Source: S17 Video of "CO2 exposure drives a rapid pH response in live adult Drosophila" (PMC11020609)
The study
The authors use a genetically encoded pH sensor to follow intracellular pH in live, intact adult female Drosophila given a short CO2 pulse, comparing control flies with flies lacking all six Imaginal disc growth factors (Idgfs, chitinase-like proteins).

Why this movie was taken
It is one of 11 recordings of Idgf-null flies. An egg chamber is imaged by confocal microscopy through the ventral abdominal cuticle of a fly glued to a glass-bottom dish. The sensor, tpHusion, is expressed ubiquitously and tethered to the plasma membrane. It carries superecliptic pHluorin (green, brighter at higher pH) and FusionRed (magenta, relatively insensitive to pH). Single merged panel. The yellow outline marks the main-body follicle cells where each channel was measured. 100% CO2 is turned on at 1 min and off at 2 min. One frame every 15 s, printed clock 00:00 to 10:00 min:sec. Scale bar 50 µm. Muscle movements inside the fly can shift the egg chambers.

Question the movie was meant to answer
Does intracellular pH in the follicle cells change during or after the CO2 pulse, and if so, when and in what way?

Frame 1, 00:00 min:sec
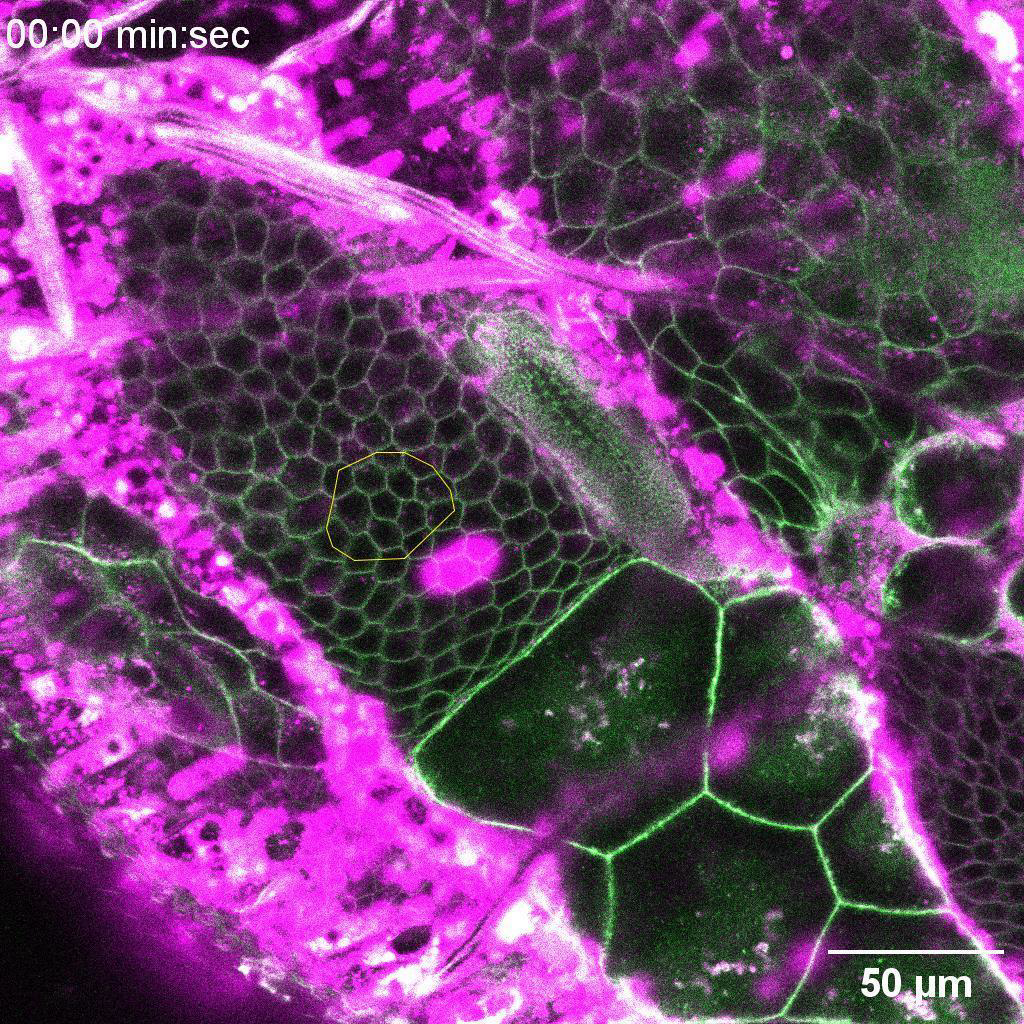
This is an ovary at work inside a living, Idgf-null fly. In the central egg chamber, a honeycomb of main-body follicle cells covers the oocyte, while large germline nurse cells at the other end supply it with cytoplasm. This layout, with narrower, elongated follicle cells along the nurse cell border, suggests about stage 10. Follicle cells secrete yolk proteins and eggshell. Muscle fibres, and probably fat body, surround the chambers.

CO2 should arrive through the tracheae and haemolymph, cross membranes, and hydrate to bicarbonate and protons, quickly acidifying the cytoplasm. Buffers, Na+/H+ exchangers and bicarbonate transporters normally oppose this. The Idgfs are secreted chitinase-like proteins, so the experiment asks whether cells developing without them handle that acid load differently. Acidification would dim pHluorin relative to FusionRed at the same membrane; loss of both would instead suggest movement or a focus shift.

The chamber is now at its pre-CO2 baseline. Pale pHluorin outlines run continuously around the follicle cells in the measured region, and strongly around the nurse cells, so pHluorin is not strongly quenched and the epithelium looks intact. Nurse cell brightness need not mean higher pH, since expression and membrane geometry differ. The intense FusionRed-channel signal in surrounding tissue may reflect sensor accumulated in acidic compartments or autofluorescence, and in some cells possibly the dsRed marker carried by this fly's mutant Idgf1 allele.

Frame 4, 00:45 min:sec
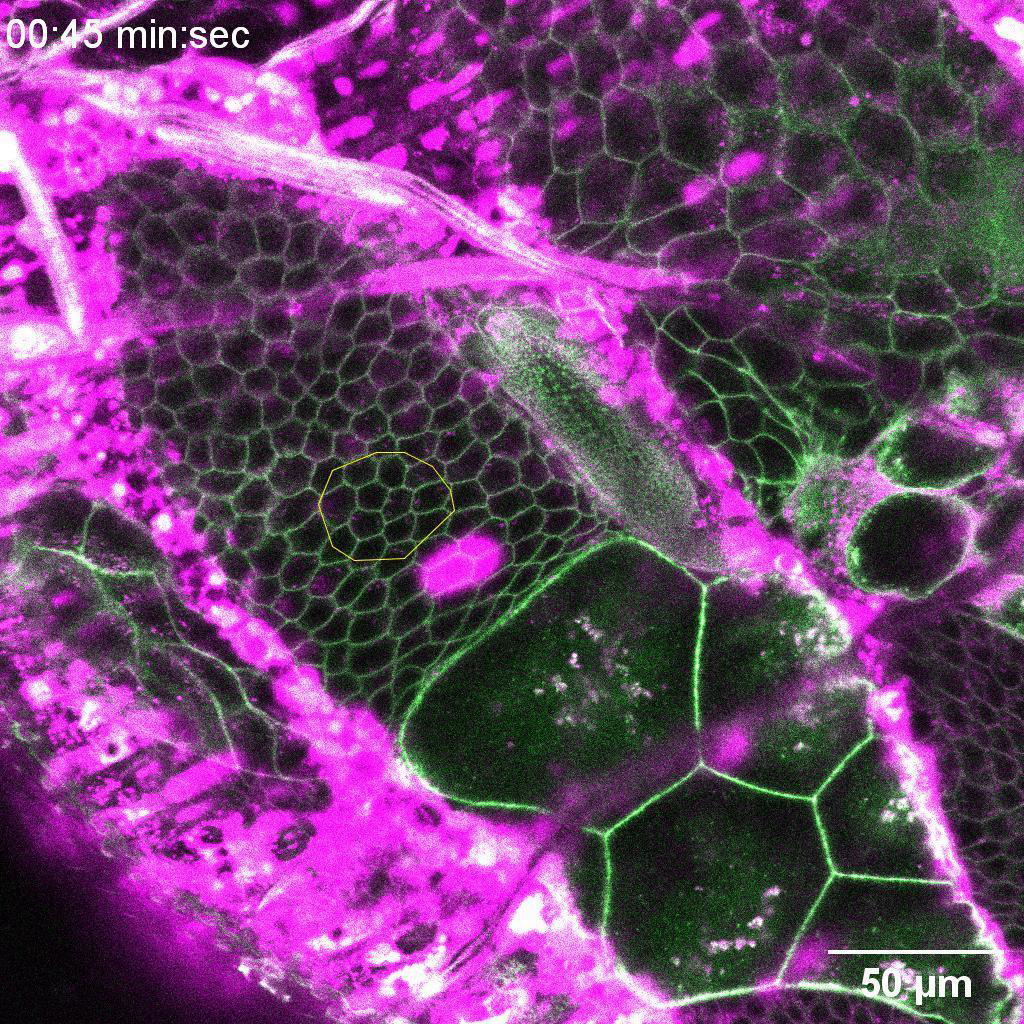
The follicle cells are still at their resting pH, which is expected because CO2 is not turned on until 01:00. Their pHluorin outlines remain continuous and at least as clear as before. The slightly crisper look coincides with tissue movement, so a small focal change explains it better than alkalinisation.

The real event is mechanical. The chamber is nearly still until 00:30, then by 00:45 the nurse cells have moved several micrometres and the oocyte-facing border of the nearest one has changed from straight to rounded. Cells of the neighbouring chambers shift and deform too, so this is probably a contraction of ovarian sheath or body muscle. In living flies such contractions help move egg chambers along the ovarioles. Because it precedes the gas, it is not a CO2 response.

The FusionRed-rich patches over the follicle and nurse cells stayed put as the chamber slid, so they probably belong to overlying tissue, perhaps muscle, rather than to the egg chamber.

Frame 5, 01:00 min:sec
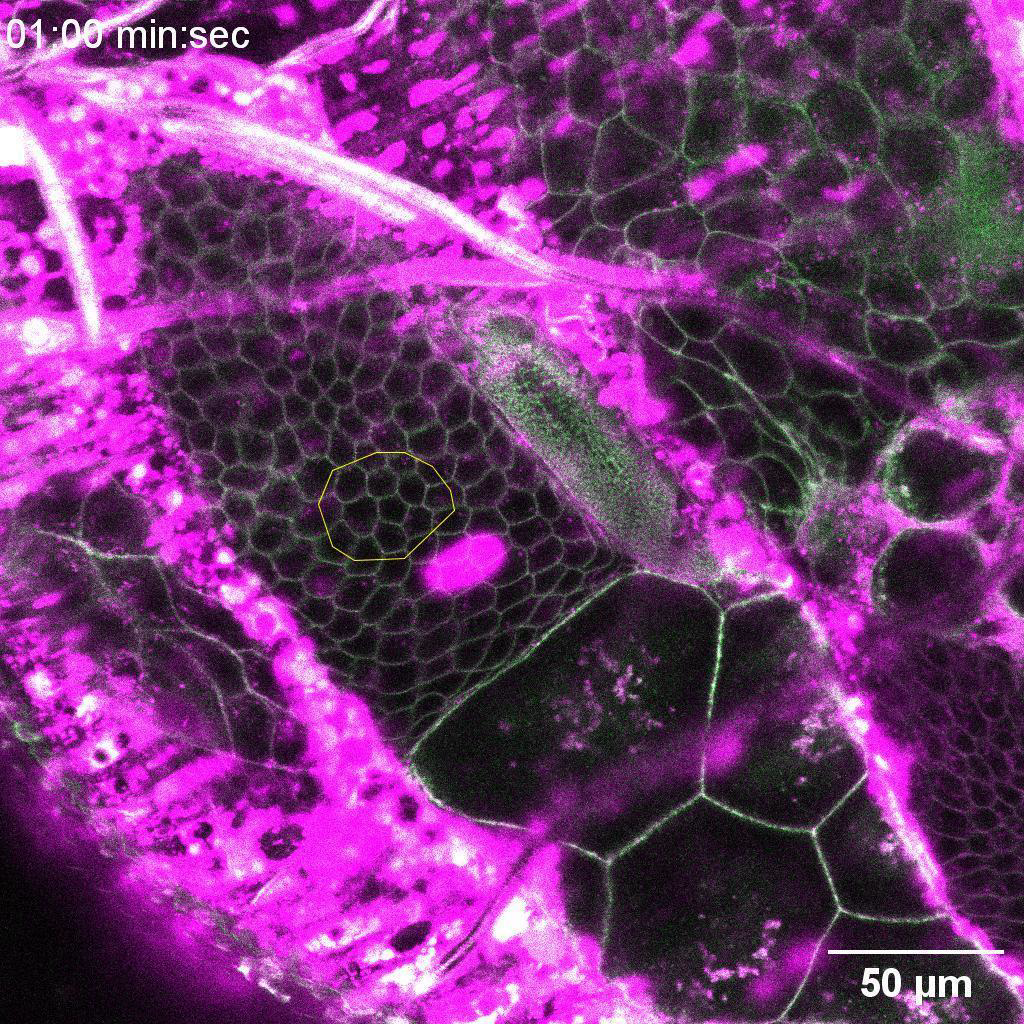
The cells have begun to acidify, in the frame stamped with the start of the CO2 pulse. Nurse cell membranes lose much of their pHluorin signal while FusionRed persists, so their outlines shift toward an even mix of the two. The follicle cells in the measured region also dim and lose their pHluorin bias, as do cells in neighbouring chambers. Losing focus should weaken both fluorophores, so a fall in pH explains this better, although the tissue moved again and the follicle cell change is subtler.

CO2 probably reaches the tissue through the tracheae and crosses membranes, and carbonic anhydrase may speed its conversion to bicarbonate and protons. Such a broad fall within one 15 s interval suggests acid loading outpaces buffering and proton export. Fifteen seconds is too coarse to time the onset precisely.

The chamber slides roughly 9 µm and the rounded nurse cell border straightens again, consistent with elastic recovery as muscle force changes. The follicle epithelium stays continuous.

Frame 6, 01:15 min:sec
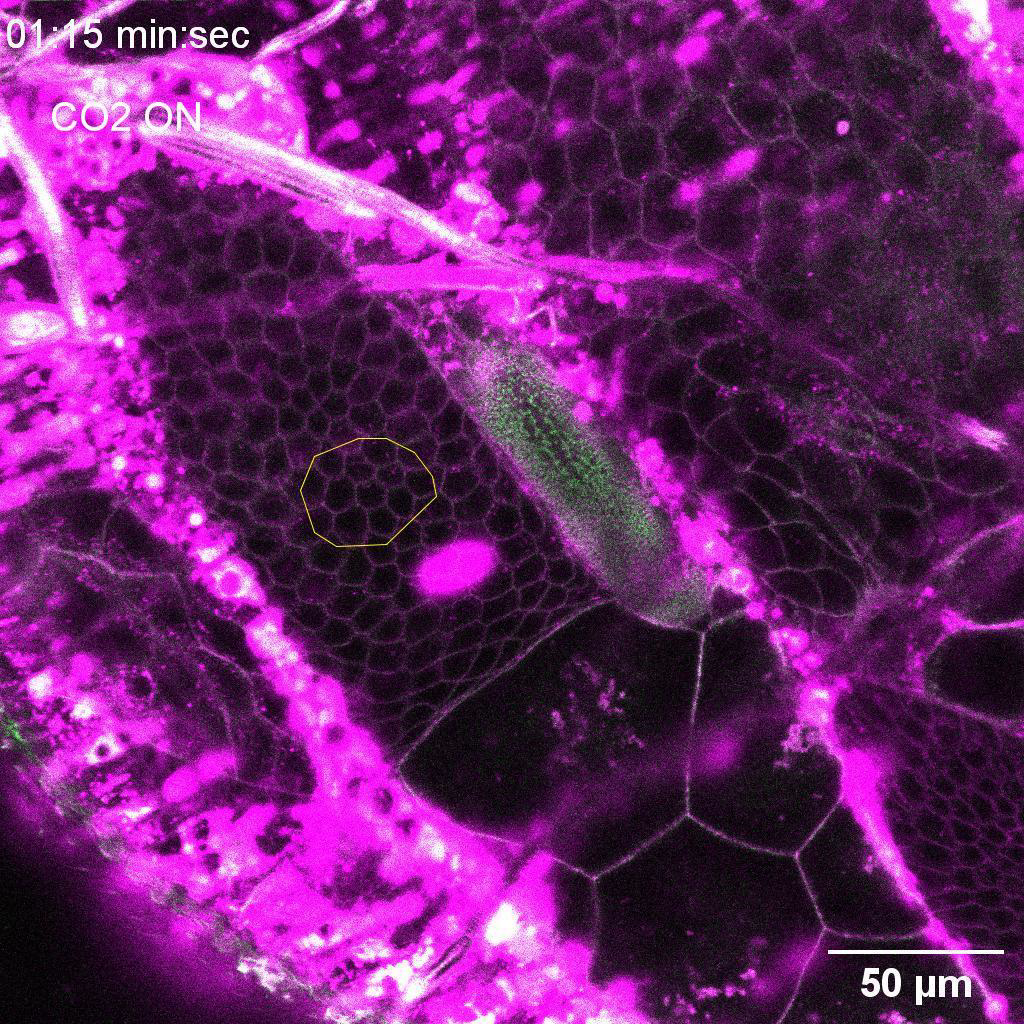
The follicle cells undergo the main acidification now, with CO2 flowing. In the outlined region pHluorin falls by about half within 15 s while FusionRed barely changes and still traces an unbroken honeycomb. Nurse cells and neighbouring epithelia change the same way, so proton loading is ovary-wide and faster than buffering and acid export can offset. Total pHluorin loss would need a far more acidic cytoplasm, and faint signal remains on nurse cell membranes.

This continues the smaller fall seen at 01:00, when follicle pHluorin had already dropped by roughly a quarter at steady FusionRed. The two steps together suggest gas reaching the cells over several seconds rather than a single switch.

The speckled body beside the nurse cells, probably oocyte surface seen where the plane passes beneath the epithelium, keeps more of its pHluorin-channel signal than the follicle cells. It may be acidifying less, or contain autofluorescent yolk.

Muscle probably still deforms the ovary: this body now indents the nearest nurse cell, and the nurse cells shift 6–8 µm while the follicle cells move about 4–5 µm in much the same direction. Movement alone would not selectively remove pHluorin across all these tissues.

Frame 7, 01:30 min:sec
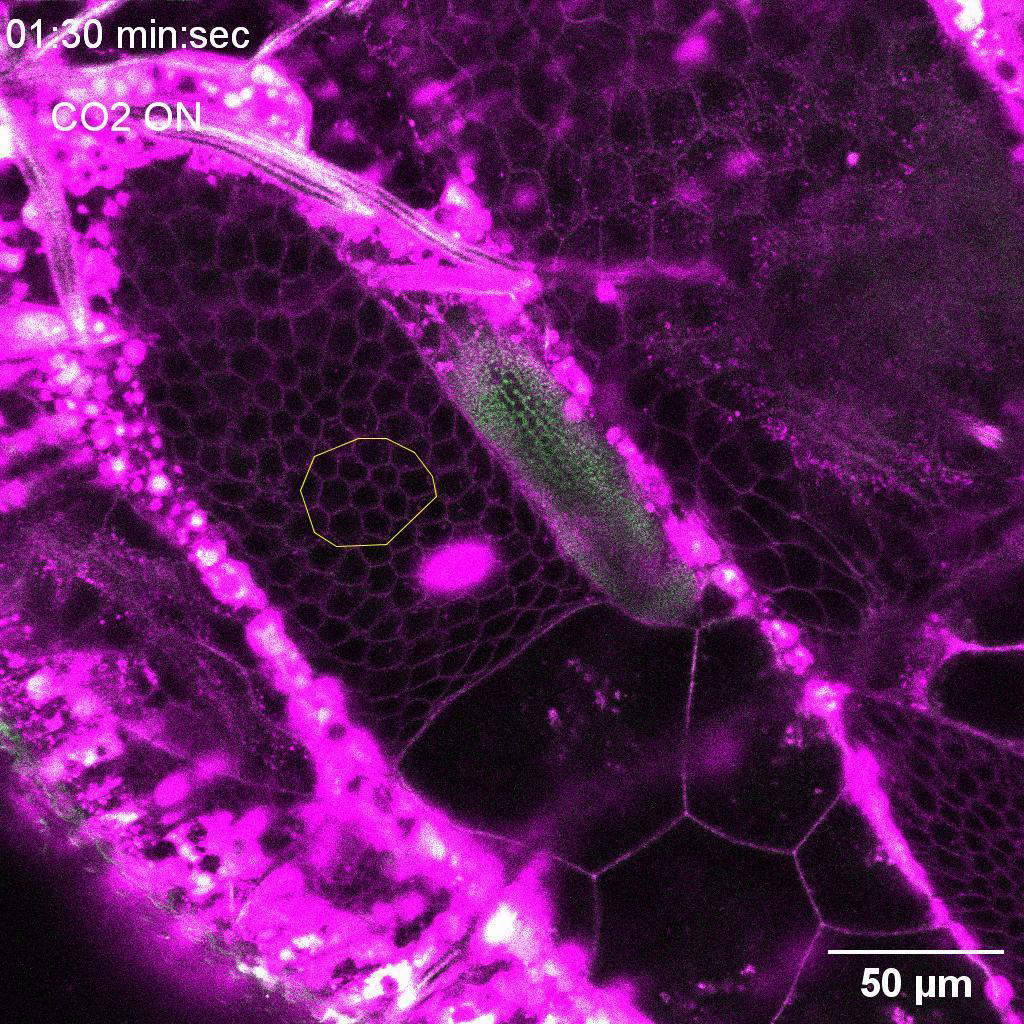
The cells keep acidifying under CO2, so the drop seen at 01:15 was not the full response. The nurse cell membranes shift from pale to clearly FusionRed-dominated, and the large cells of the neighbouring chamber change the same way. The measured follicle cells take a smaller further step because little pHluorin remained visible there. Their FusionRed honeycomb is unbroken, so the epithelium stays intact while CO2 probably continues to supply protons faster than buffers and acid exporters can remove them. No recovery is visible yet.

Slight FusionRed dimming could reflect focus, but the nurse cells moved only 1–2 µm, so focus alone poorly explains their colour shift. The chamber on the far side of the speckled body slides much more and partly leaves the focal plane, so its fading outlines are weaker evidence.

The speckled body still keeps its pHluorin-channel signal after about 30 s of CO2, which makes autofluorescent yolk or eggshell material somewhat likelier, though weaker acidification remains possible.

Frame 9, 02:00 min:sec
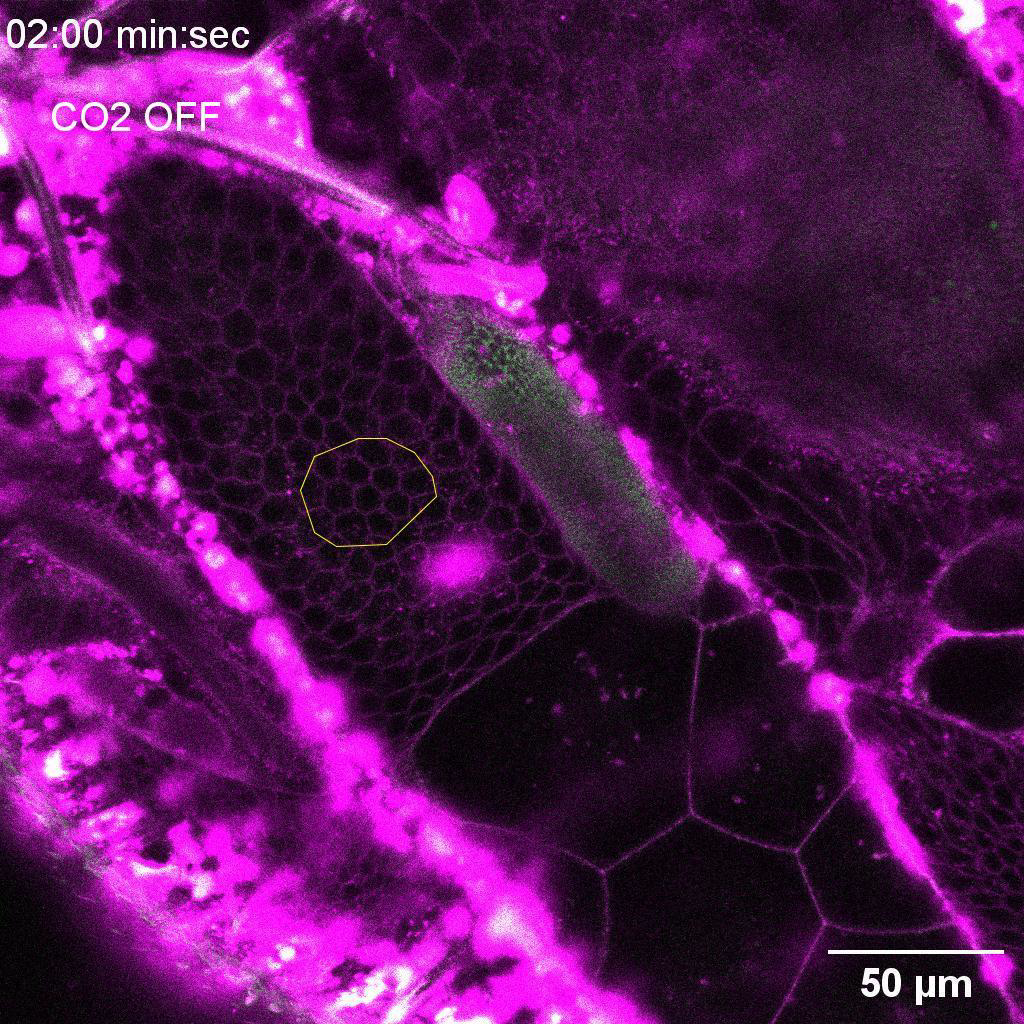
The follicle cells stay acidified through the last half-minute of CO2, with no sign of recovery by 02:00, just as the gas goes off. Inside the outline, FusionRed still draws an intact honeycomb, and the pHluorin-to-FusionRed ratio holds at about a third of its starting value. The nurse cell membranes remain FusionRed-dominated. After the steep earlier fall, the response is at a plateau. Either buffering and acid export now roughly match proton loading, or pHluorin is too dim to reveal further acidification. Recovery is not expected yet, because dissolved CO2 must still diffuse out.

The ovary has also become quiet. The main chamber moves only about 1 µm per frame, after shifts of 4–9 µm just before and at the start of the gas; only the neighbouring chamber drifts, by about 4 µm per frame. CO2 is the usual fly anaesthetic, so it has probably suppressed sheath and body muscle, directly or through their nerves.

The speckled body's core keeps dimming in the pHluorin channel while the chamber is nearly still. Part of its signal is therefore probably sensor that acidifies too, over a remainder that could be autofluorescent yolk, although a slow depth change may contribute.

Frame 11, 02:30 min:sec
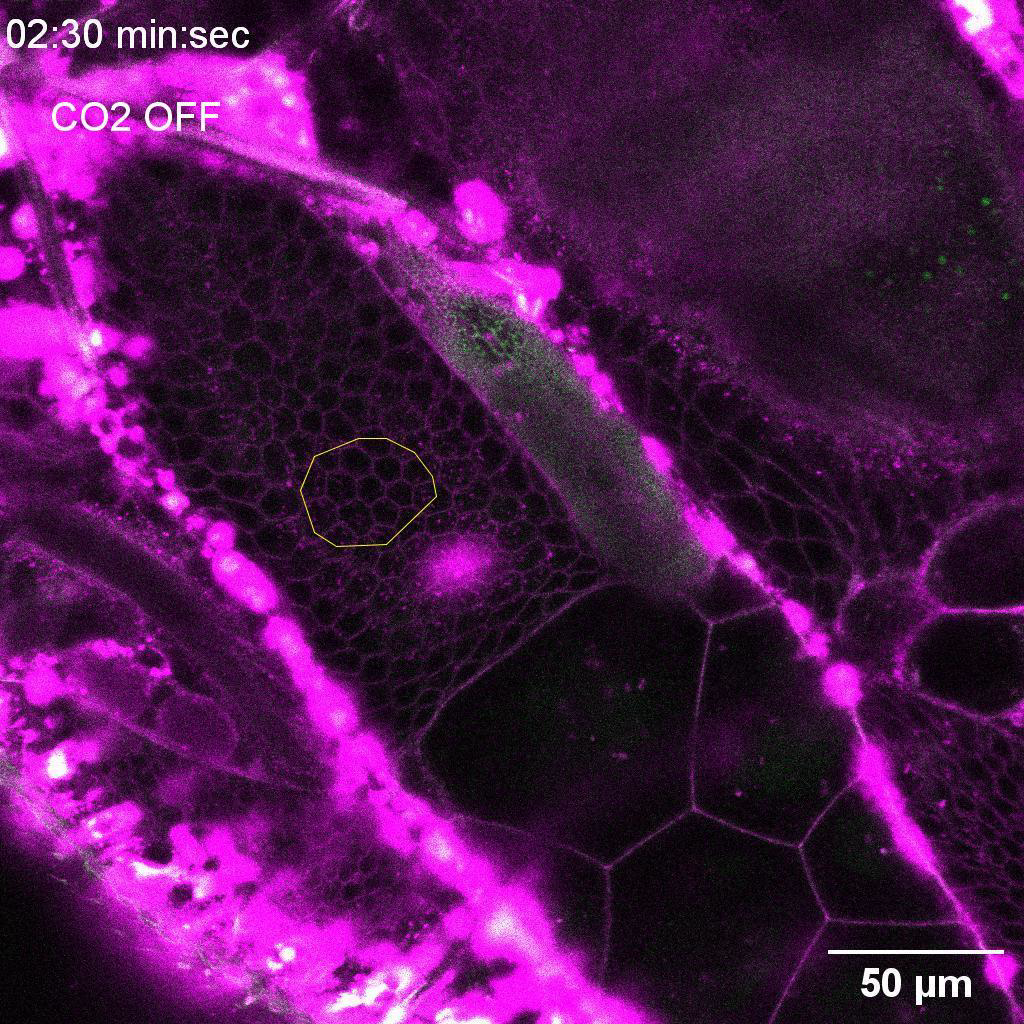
The ovary is only just beginning to recover 30 s after the gas went off. As CO2 leaves through tracheae and haemolymph, bicarbonate and protons should recombine into CO2, drawing pH back up even without extra acid export. At 02:15 the ovary still looks as it did at shut-off. By 02:30 the nurse cell membranes are slightly paler, regaining a little pHluorin relative to FusionRed, and a faint pHluorin-channel haze appears inside those cells. The measured follicle honeycomb stays FusionRed-dominated, but its ratio has risen by about 6%, so both cell types probably turn at the same time while still close to their most acidic state.

The tissue is still fairly quiet: nurse cells move about 1 µm and follicle cells 1–2 µm, while the speckled body and neighbouring stretched cells drift about 3–5 µm. Focus changes could contribute to so small a rise, so this onset is tentative until it continues. Scattered pHluorin-channel puncta become more visible in the large neighbouring chamber; they are probably vesicles or autofluorescent yolk entering the plane, and are not evidence of membrane-wide alkalinisation.

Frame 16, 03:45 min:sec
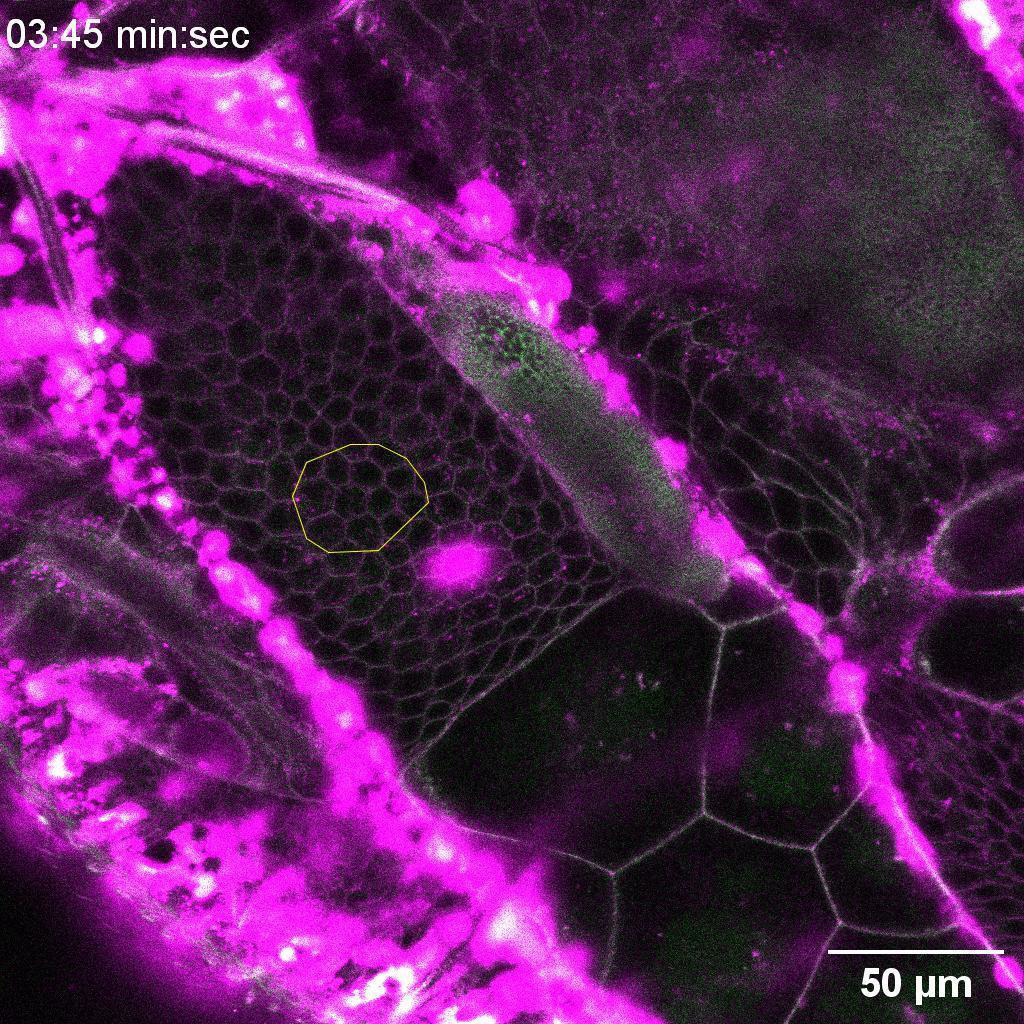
The follicle cells are now recovering, and so is the rest of the ovary, which supports the tentative onset seen at 02:30. Nurse cell membranes and the follicle honeycomb become paler frame by frame from 02:45, and in step: by 03:45 each has regained roughly 35–45% of the ratio it lost. pHluorin again contributes clearly to the outlines in the measured region, although they still look mixed rather than pHluorin-rich, so recovery is incomplete.

The rise is far slower than the fall: less than half is regained 1 min 45 s after the gas went off, whereas most of the drop took 15–30 s. CO2 washout through tracheae and haemolymph probably sets this pace, as bicarbonate and protons recombine into CO2. Acid exporters may help, but this movie cannot separate the two.

The tissue stays almost motionless, with follicle and nurse cells moving only about 1 µm per frame even when the outline is repositioned at 03:15. Muscle probably remains suppressed, and the slow colour shift, also present in neighbouring chambers and the fibrous tissue alongside, is real alkalinisation rather than a change of focus or position.

